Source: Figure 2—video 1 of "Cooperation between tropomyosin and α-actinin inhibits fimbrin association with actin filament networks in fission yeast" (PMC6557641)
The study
The authors ask how actin-binding proteins sort to different actin networks in the same cytoplasm, using live imaging of fission yeast (Schizosaccharomyces pombe) and purified proteins. Two of the proteins studied are actin crosslinkers: α-actinin Ain1, a contractile ring protein, and fimbrin Fim1, found mainly at endocytic actin patches.

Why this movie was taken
It compares Ain1 in live cells with and without Fim1, at two expression levels. Three rows: top, fim1-1Δ (no fimbrin) with Ain1-GFP at its endogenous level; middle, fim1-1Δ with Ain1-GFP overexpressed from the medium-strength 41Xnmt promoter ("41X"); bottom, wild-type background with the same overexpression. In each row the left image is Ain1-GFP and the right image is ArpC5-mCherry, an actin patch marker, both shown in grey. Yellow arrowheads, only in the middle row, mark cell ends chosen by the authors. Spinning-disk confocal, 1 frame per second; printed clock 0 to 29 s. Scale bars 5 µm.

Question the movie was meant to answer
Where is Ain1-GFP relative to the actin patch marker, and does this differ with Fim1 present or absent and with Ain1 level?

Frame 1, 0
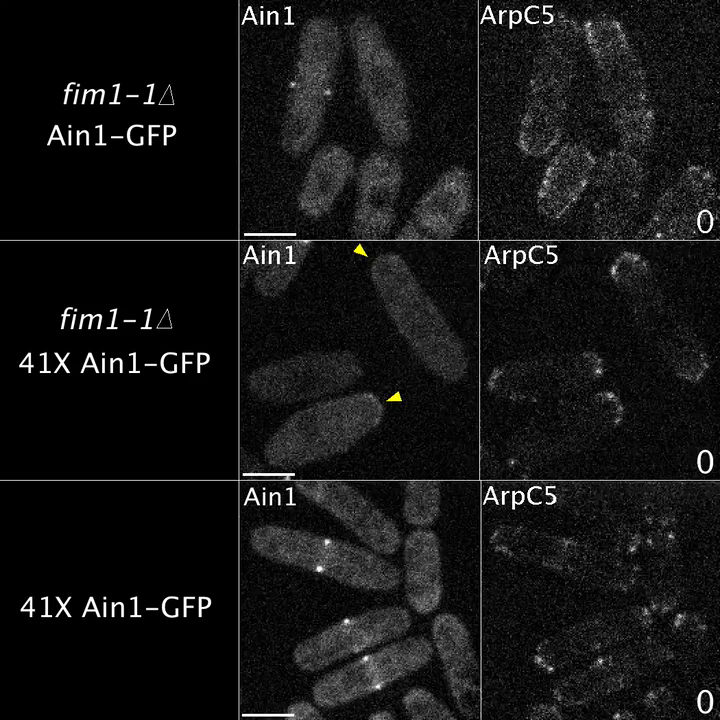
Fission yeast build distinct actin networks in one shared cytoplasm. At endocytic patches, Arp2/3 complex, marked here by its ArpC5 subunit, nucleates short branched filaments that help pull the membrane inward against turgor; in dividing cells, the formin Cdc12 makes longer filaments that myosin gathers into the contractile ring. Other work places fimbrin Fim1 mainly on patches and α-actinin Ain1 on rings. The experiment asks whether Fim1 keeps Ain1 off patches, and whether Ain1 abundance matters, by removing the first and raising the second.

At the start, Ain1 marks the ring in one fimbrin-less cell at endogenous level, as two spots on opposite sides of mid-cell where the optical section cuts the ring. The rest of its Ain1 is diffuse, with no clear counterpart to the ArpC5 patches, which are scattered along the cell sides as well as the ends. With Fim1 present, excess Ain1 still concentrates in rings and leaves the ArpC5-rich patches without obvious enrichment. Without Fim1, overexpressed Ain1 is mostly cytoplasmic, but a faint rim at the lower arrowed end coincides with clustered ArpC5, possibly Ain1 on patches. One noisy frame cannot settle this; recurring, short-lived spots matching ArpC5 would be stronger evidence.

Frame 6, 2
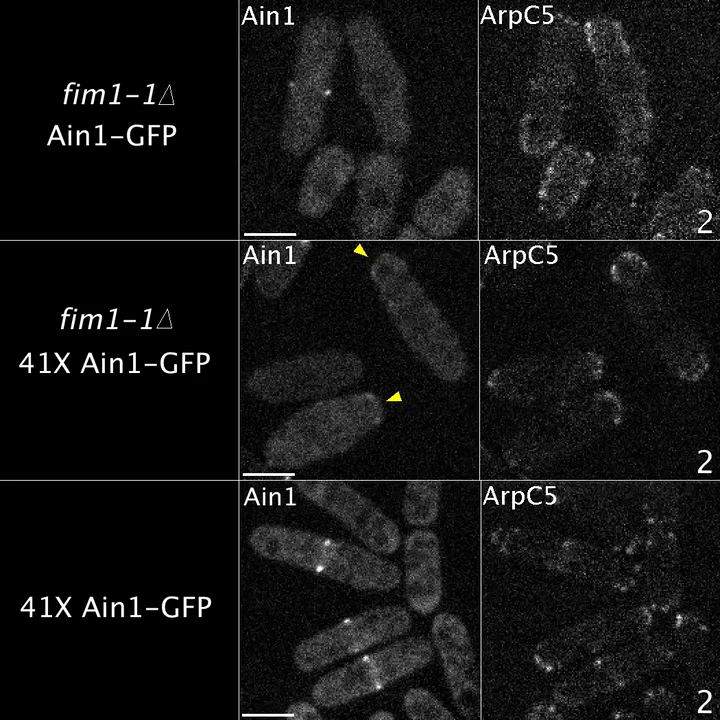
Without Fim1, excess Ain1 now gathers at the cortex of a second cell end where Arp2/3 complex is active. The upper arrowed tip gains a thin Ain1 rim around a dimmer interior by clock 1 and keeps it at clock 2, over the same end as its ArpC5 cluster. At the lower arrowed end the rim is stronger, and one Ain1 spot at its far edge sits over a separate ArpC5 spot at clock 1. This strengthens the case for Ain1 on patches, probably because filaments normally occupied by fimbrin are open to an abundant competitor. The signal is still close to noise, and most patches are too crowded to pair one by one.

The controls lack such a match: fimbrin-less cells with endogenous Ain1 show only the ring, and overexpressing cells with Fim1 keep Ain1 mainly on rings. One of these already had an Ain1 line across mid-cell between its ring spots, and a second gains a clearer one by clock 2. Two seconds is too short for ring assembly, so a slight focus shift is likelier. Some ArpC5 spots change brightness, but patches typically last longer than this interval, so no full cycle can be read yet.

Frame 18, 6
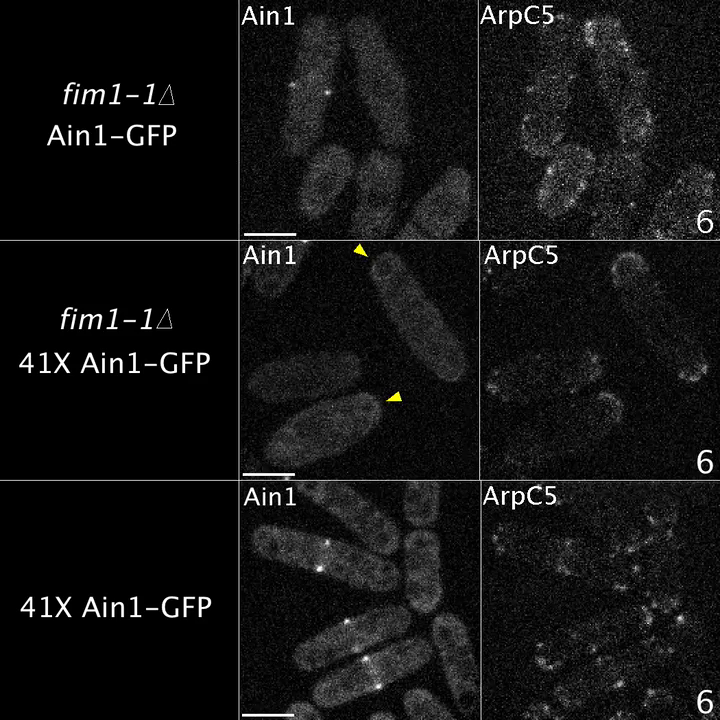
Arp2/3-rich patches turn over at the cell ends, and without Fim1 the excess Ain1 rim shifts with them. At the upper arrowed tip ArpC5 goes from brighter spots on one flank toward a more even arc, probably as some patches fade and others assemble, and the Ain1 rim, strongest on that flank from clock 1 to 5, weakens there too. The non-arrowed end of the same cell gains ArpC5 and a faint Ain1 edge by clock 5 to 6. Across the three overexpressing fimbrin-less cells, cortical places that gain or lose ArpC5 over these four seconds tend to gain or lose Ain1. That fits a crosslinker rebinding successive patches from a large cytoplasmic pool; a fixed unevenness of the cytoplasm would not move with ArpC5. Closely packed patches still cannot be followed singly.

With Fim1 present, the rings are the steadier structures: Ain1 spots hold position while nearby ArpC5 spots flicker. One ring-bearing cell also has ArpC5 at mid-cell, so ring and patch networks lie close together there, yet Ain1 remains concentrated in the ring. Endogenous Ain1 without Fim1 still shows only the ring.

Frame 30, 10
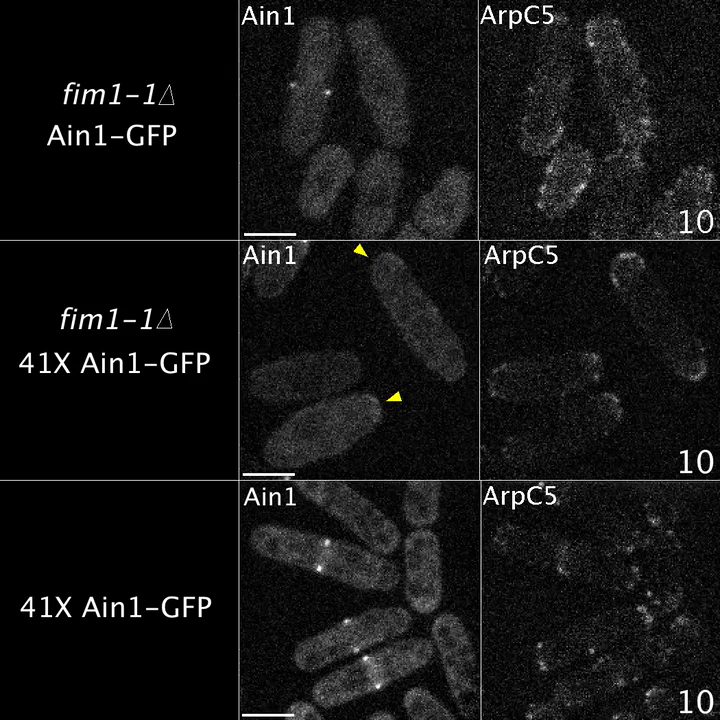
Arp2/3 networks keep remodelling within seconds, and in fimbrin-less cells excess Ain1 follows them at more than the arrowed ends. At the lower arrowed end ArpC5 spreads from one flank round to the tip, and the Ain1 rim moves the same way. ArpC5 at the non-arrowed end of the upper arrowed cell peaks around clock 7 to 9, with a faint Ain1 edge over it at clock 6 to 8 that is weaker by clock 10. The dimmer neighbour, with less Ain1 to show, has ArpC5 at both ends but at best a marginal Ain1 edge. Ain1 probably binds patches weakly and briefly, against a large soluble pool. On the side of the upper arrowed cell, near mid-cell, a small Ain1 spot shows at clock 8 and 10 with no ArpC5 beneath it, so it is not a patch.

With Fim1 present, ArpC5 at one edge of an Ain1 ring fades between clock 8 and 10 while ArpC5 at the opposite edge strengthens. Ain1 stays at both edges, so patches come and go beside a ring that keeps its crosslinker. Endogenous Ain1 without Fim1 still shows only the ring.

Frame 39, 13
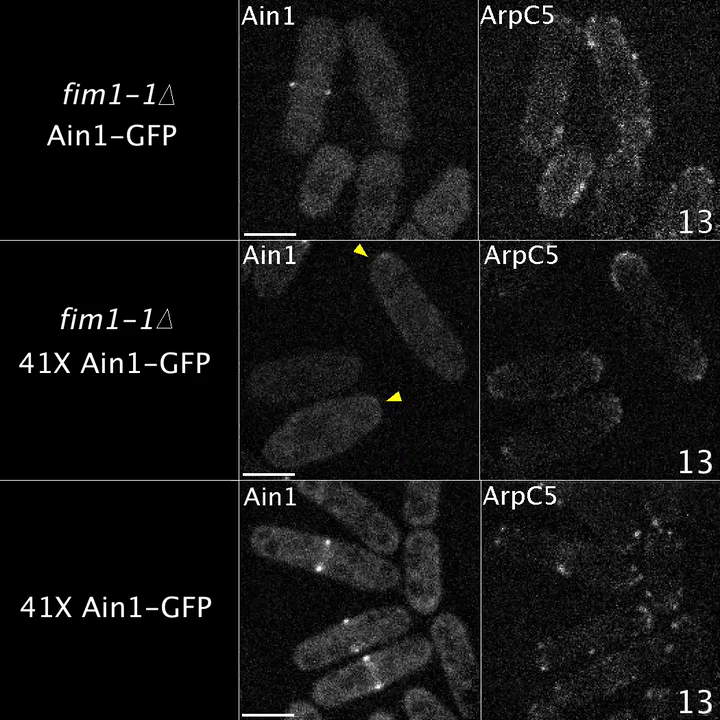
Without Fim1, excess Ain1 now rises and falls at the cortex with Arp2/3 complex. ArpC5 at the upper arrowed tip brightens to a peak around clock 11, and Ain1 collects into a compact cap over it by clock 12 to 13. At the lower arrowed end ArpC5 fades on the upper flank and the Ain1 rim there fades by clock 12. A crosslinker that gains and loses a place as patches build and disassemble would behave this way. The match is loose: a bright ArpC5 spot on the flank of the upper tip carries little Ain1. The Ain1 spot on the side of this cell is still there without ArpC5.

At its endogenous level Ain1 does not follow, even with no fimbrin to compete. In a small fimbrin-less cell, ArpC5 along one side strengthens into a bright streak by clock 13, probably several closely packed patches assembling, while Ain1 in that cell stays diffuse.

With Fim1 present, an ArpC5 spot brightens at mid-cell beside one end of an Ain1 ring. The Ain1 ring spot was there before, so a patch forming beside the ring is the simpler reading; endocytosis is known to concentrate at division sites.

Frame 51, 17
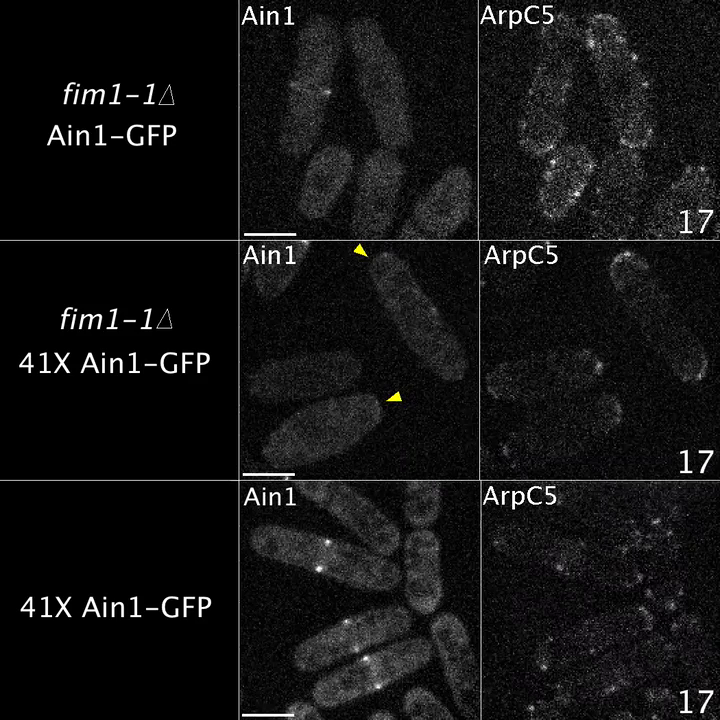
Arp2/3 patches keep assembling and dispersing, and Ain1's part again depends on its level. In the small fimbrin-less cell at endogenous Ain1, the ArpC5 streak breaks into separate spots, supporting the idea that it was several patches close together; Ain1 there stays diffuse. In the fimbrin-less overexpressing cells, the Ain1 cap at the upper arrowed tip lasts through clock 15 and weakens by 17, while ArpC5 there is only slightly down, so Ain1 need not leave exactly with Arp2/3 complex. In the dim neighbour, ArpC5 builds into a compact spot at one end over about four seconds, with a faint Ain1 edge beside it at clock 15 to 16 that is close to noise.

The Ain1 spot on the side of the upper arrowed cell, near mid-cell, holds its place with no ArpC5 beneath it. It is probably not a patch and could be a node, a ring precursor or a cable.

With Fim1, ArpC5 beside the Ain1 ring stays bright and dips at clock 17 while the Ain1 spot persists, so the two behave independently. The Ain1 line across that ring fades, but the neighbour's hardly changes; a local change in how the section cuts this cell is likelier than ring disassembly.

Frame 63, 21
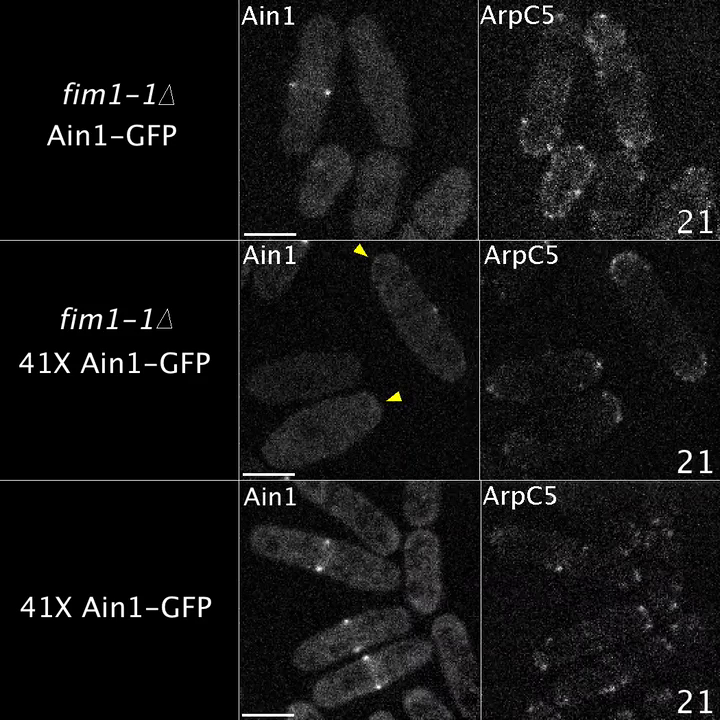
Without fimbrin, excess Ain1 occupies two kinds of site, one of them free of Arp2/3 complex. In the upper arrowed cell, the Ain1 spot on the side near mid-cell keeps its place and is brightest at clock 20 to 21, with no ArpC5 beneath it. Its position and steadiness suggest a node or faint ring precursor cut by the optical section, though no partner is clear on the opposite side.

Patches are the other site. At the upper arrowed tip, ArpC5 grows along one flank by clock 20 to 21 and the weak Ain1 rim shifts toward that flank. In the dim neighbour, Ain1 shows faintly over the compact ArpC5 spot around clock 18 and over ArpC5 at the other end around clock 19 to 20. ArpC5 also strengthens along one flank of the lower arrowed end, where Ain1 so far gains only a faint rim. At endogenous Ain1, several ArpC5 spots along one long cell fade with no Ain1 counterpart.

With Fim1, Ain1 stays in its ring spots. The faded line across one ring shows no clear recovery, and its neighbour's line stays strong, so the two cells do not share a focus change.

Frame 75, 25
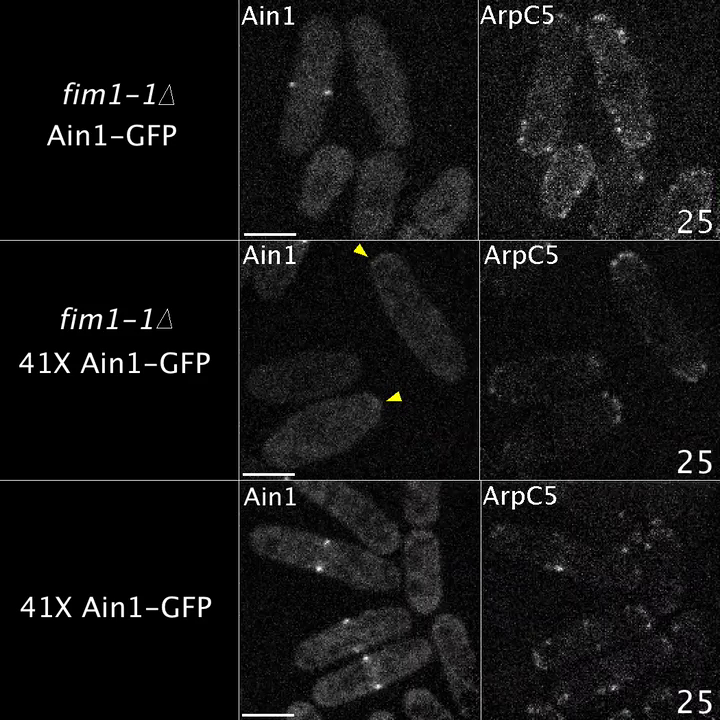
Arp2/3 patches complete a turnover step here. In the dim fimbrin-less overexpressing cell, the compact ArpC5 spot at one end drops sharply within about a second and is nearly gone by clock 25. Disassembly or inward movement out of focus probably explains this better than bleaching, which would be more gradual; Ain1 there was already close to the cytoplasmic level. At the lower arrowed end, the flank where ArpC5 has grown now carries a clearer Ain1 rim, so Ain1 returns to an end where it had become marginal, as Arp2/3 complex builds up again. At endogenous Ain1, new ArpC5 spots line one flank of a long fimbrin-less cell from about clock 23, while its Ain1 stays diffuse.

The Ain1 spot on the side of the upper arrowed cell dims after clock 21 and is indistinct at 25, so it may be thinning or moving out of focus.

With Fim1, ArpC5 beside one ring edge grows brighter still while Ain1 holds its place there, and a second ring-bearing cell begins to gain ArpC5 beside one of its Ain1 spots. Patches thus assemble next to longer-lived rings. The first ring's mid-cell line fades further.

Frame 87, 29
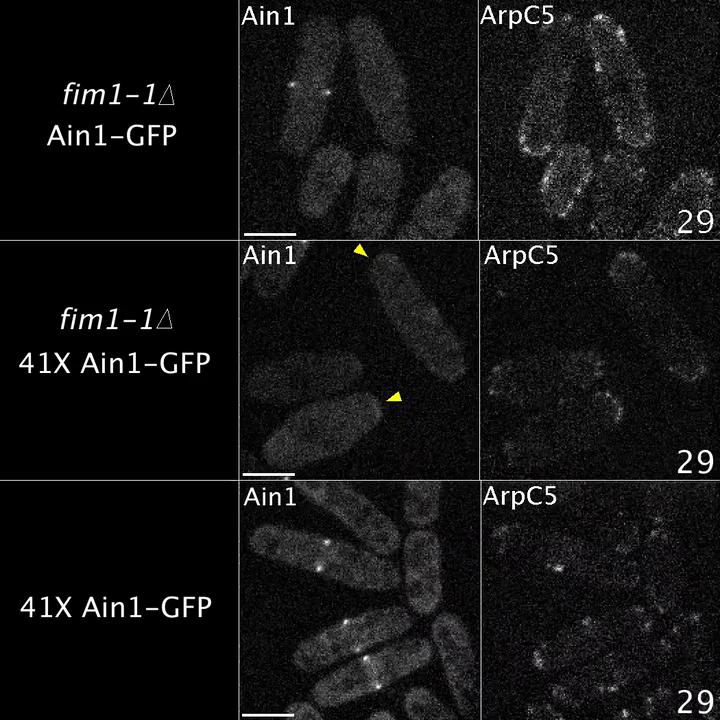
Arp2/3 patches go on turning over at separate sites, and only excess Ain1 without fimbrin shows up over them. At endogenous Ain1, ArpC5 strengthens along one side of the small fimbrin-less cell by clock 28 to 29. In the long cell, spots near one end of a flank fade as a bright new one appears farther along the same flank. Ain1 stays diffuse in both, so losing fimbrin alone does not visibly bring it to patches.

With excess Ain1 and no fimbrin, the lower arrowed end keeps a bright ArpC5 arc with an Ain1 rim along it. At the upper arrowed tip ArpC5 dims, most of all on one flank, and Ain1 on that flank weakens too. The cytoplasmic pool still dominates, so binding is probably weak. The Ain1 spot on the side of this cell is visible again at clock 26 and persists faintly, still without ArpC5; its loss at 25 was brief.

With Fim1, ArpC5 strengthens beside a ring edge in a second dividing cell while Ain1 stays in its ring spots. Abundant Ain1 therefore keeps to ring actin where fimbrin is present, even with patches close by.

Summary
Fission yeast keep two actin networks in one cytoplasm: Arp2/3-branched patches that drive endocytosis, and a formin-built contractile ring. Over 29 s, ArpC5 shows patch networks being remodelled within seconds. In a small fimbrin-less cell with endogenous Ain1, ArpC5 strengthens into a streak by 13 s, is broken into spots by 17 s and lines the opposite side by 28–29 s. Ain1 stays diffuse there, while a neighbouring cell keeps its ring spots throughout. Without fimbrin, excess Ain1 is mostly cytoplasmic but forms faint rims and caps over ArpC5-rich ends, and these shift with ArpC5: at the upper arrowed tip a cap forms by 12–13 s and weakens by 17 s, and at the lower end the rim fades by 12 s and is clear again by 25 s as ArpC5 regrows. With Fim1, excess Ain1 holds to rings as nearby patches brighten and fade. Fimbrin probably occupies patch filaments, leaving Ain1 a visible place there only when fimbrin is absent and Ain1 abundant. Tropomyosin is also known to enter patches without fimbrin [PMC5404920], so it might help Ain1 there.

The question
Answered for these few cells. Endogenous Ain1 without Fim1 marks a ring but not ArpC5 patches, even where ArpC5 is strong (13 and 29 s). Excess Ain1 without Fim1 does reach patches, weakly. In the two cells where it was averaged over many patches, Ain1 rose at the ArpC5 peak by roughly a third of its cytoplasmic level and fell again over the next several seconds; in the third cell, the lower arrowed one, Ain1 also varied with ArpC5 along the cortex. This held at arrowed and unarrowed ends. The same average gives about 5% at endogenous Ain1 and 9% for excess Ain1 with Fim1, so with fimbrin there is at most a trace. Bright ArpC5 without Ain1 in the endogenous cells argues against signal leaking between channels. Single patches are mostly too crowded and noisy to pair, some bright ones carry little Ain1, and only three cells show the effect.

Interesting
1. Without fimbrin, ArpC5 lines cell sides in several cells at endogenous Ain1 but mostly caps the ends when Ain1 is in excess. Abundant Ain1 might partly restore patch polarity. Confidence is low, because cell-cycle stage and focus could differ. Scoring patch position in many stage-matched interphase cells across an Ain1 dose series would test it.

2. With Fim1, ArpC5 stays beside the same edge of one Ain1 ring from about 10 s to the end and grows brighter, and a second ring gains ArpC5 at one edge from about 22 s. Actin patch proteins last about 20 s in other work [PMC6977972], so this may be successive patches at an endocytic hotspot on the division site. I am sure of the persistence, less so that the patches are separate. Three-dimensional imaging with an endocytic coat marker would tell.

3. In the upper arrowed cell, an Ain1 spot without ArpC5 holds one place on the side near mid-cell from about 8 s to the end, brightest at 20–21 s and briefly lost at 25 s. It may be a node, a ring precursor or a bundle. Confidence is high that it is real, low on identity. Z-stacks with Cdc12 or myosin, plus tropomyosin for cables, could identify it.

